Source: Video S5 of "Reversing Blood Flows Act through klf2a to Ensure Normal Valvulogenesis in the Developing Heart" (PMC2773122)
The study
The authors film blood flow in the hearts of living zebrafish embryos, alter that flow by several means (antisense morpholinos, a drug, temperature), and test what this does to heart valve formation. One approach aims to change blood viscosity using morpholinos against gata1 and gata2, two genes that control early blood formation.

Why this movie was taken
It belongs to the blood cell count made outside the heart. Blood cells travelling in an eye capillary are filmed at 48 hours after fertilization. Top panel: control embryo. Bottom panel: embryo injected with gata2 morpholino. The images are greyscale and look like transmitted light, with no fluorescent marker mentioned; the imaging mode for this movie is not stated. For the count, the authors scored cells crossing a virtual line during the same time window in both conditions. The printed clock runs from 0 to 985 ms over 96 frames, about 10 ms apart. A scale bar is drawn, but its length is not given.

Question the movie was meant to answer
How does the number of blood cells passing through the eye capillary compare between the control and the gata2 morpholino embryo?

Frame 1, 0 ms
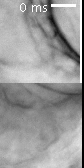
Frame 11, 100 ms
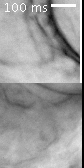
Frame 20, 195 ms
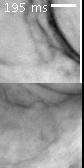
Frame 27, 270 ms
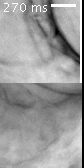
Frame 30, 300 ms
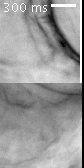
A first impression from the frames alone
Sparse blood cells in the morphant travel faster, so a line-crossing count understates how dilute the blood is. Seen: single morphant cells take the arched vessel at about 1.7 to 3.8 scale bars per 100 ms by the notes, and the control stream moves at about 0.5 to 1.4. Established: cells crossing a line depend on concentration, speed and lumen area. Inference: with higher speed and fewer crossings, the drop in cell concentration would exceed the drop in count. Thinner blood, less crowding, a narrower lumen or simply a different vessel could raise the speed. The bar is drawn only on the control panel, so a shared scale is assumed.

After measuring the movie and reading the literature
Sparse blood cells move faster in eye vessel
In one second of film from one embryo each, 3 of 4 blood cells in the gata2-depleted embryo outran all 5 tracked control cells, but the vessels differ in width and probably in identity, so the movie cannot say whether counting cells at a line understates how dilute the blood is.

What the movie cannot test comes first. It has one embryo per condition, different-looking vessels, no readable lumen walls and no scale bar on the morphant panel. The claim that the count understates how dilute the blood is needs cells per volume, hence lumen area in the same vessel. With the swath of moving cells as a stand-in, the answer is undecided: volume-flow ratio about 1.5, interval 0.5-5.

What is seen: kymographs give four morphant cells. On the lower limb 3 of 4 outrun all 5 tracked control cells (8.7, 5.8, 7.7 against at most 3.2 px/frame); the fourth, at 3.0, does not. In the narrow arch 3 of 3 run at 9-11 px/frame. Frames are not duplicated and drift is negligible.

Several measurements go against a general speed-up in the morphant. One of its cells crawls at 1.2 px/frame upstream and an object waits at the junction. The fourth cell nearly stalls, and my first ratio left that out. The control's thin channels reach 5 px/frame. Over half the morphant frames have no cell to time. The control shows one flow cycle in 985 ms where the paper's control heart takes 590 ms, so the clock is not secure.

The likeliest reason for the gap is that narrower segments were filmed in the morphant, since thin segments are faster in both animals. Yet thin-to-thin the morphant is still about three times faster, so reduced crowding remains possible; it is known that cell speed falls as cells accumulate in zebrafish trunk microvessels. Neither cause is tested here. Stronger heart flow is not supported by the paper's AV velocities.

What speed does support is narrower: cells per length of vessel are about 0.11-0.23 of control, while 3-4 crossings against 6-11 give 0.27-0.67. This is arithmetic from the same few cells, and it says nothing of volume or viscosity.

The passages read and the figures that could bear on the count report the count, 72% fewer cells, and heart velocities, but no capillary speed or diameter. The correction is standard and zebrafish studies now make it. In gata1 morphants intersegmental vessels are narrower and modelled intersegmental flow is lower, a reason to doubt a general speed-up. What is left as new is a single clip of a known effect, useful as a caution about flux counts and no more.

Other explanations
1) Less crowding or occlusive resistance (about 0.25 as main cause). For: 1/v rises linearly with cell number in zebrafish trunk microvessels (PMC5747476); thin-to-thin gap remains. Against: c3 has no other cell detected ahead of it in the arch yet slows; cells crawl upstream. Untested in this vessel.
2) Stronger heart output (under 0.05). Against: Fig S4 AV velocity in gata2 is 0.44 vs 0.48 anterograde and 0.26 vs 0.34 cm/s retrograde; those are other embryos.
3) Cardiac-phase sampling (contributing). For: control speed varies about 3-fold; over half the morphant frames cannot be timed. Against: 3 of 4 lower-limb cells and 3 of 3 arch cells exceed every control track and the control's peak of about 3 px/frame.
4) Unequal scale or frame rate (about 0.1). For: bar on one panel only; one control cycle per 985 ms does not match the 590 ms in Fig 2A. Against: similar cell areas, no duplicate frames; neither tests frame rate.

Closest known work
Nearest: PMC5747476 (opened in passages): zebrafish trunk microvessels; 1/v increases linearly with number of cells, i.e. fewer cells, faster cells. Left as new: only that a gata2 morphant eye vessel in one clip shows fast sparse cells, with cause untested.
PMC8087980 (opened in passages): tube hematocrit from flux, velocity and diameter, the very correction proposed; rat muscle.
PMC10721208 (opened in passages): gata1 morphants; intersegmental diameters vary with hematocrit and are reduced in morphants, caudal artery flow maintained; model predicts lower intersegmental flow, which runs against a general speed-up.
PMC9251365 (opened in passages): zebrafish speed, diameter and tube hematocrit measured separately; no morphant.
PMC11480766 (opened in passages): cells linger at bifurcations in microchannels; resembles the junction pause only.

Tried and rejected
Duplicates and drift: none found. First downstream speed ratio omitted c3's stall; replaced by whole-limb transit times. Automatic morphant crossing count failed (median 0-1), so track counts are used. Lumen edges from the median image are unreadable, so swath is a weak proxy. Narrow morphant against wide control alone was rejected as unfair. Heart velocity as driver is contradicted by Fig S4. The 0.98 thin-to-thin chance of a check is not relied on: three cells and discrete width guesses.

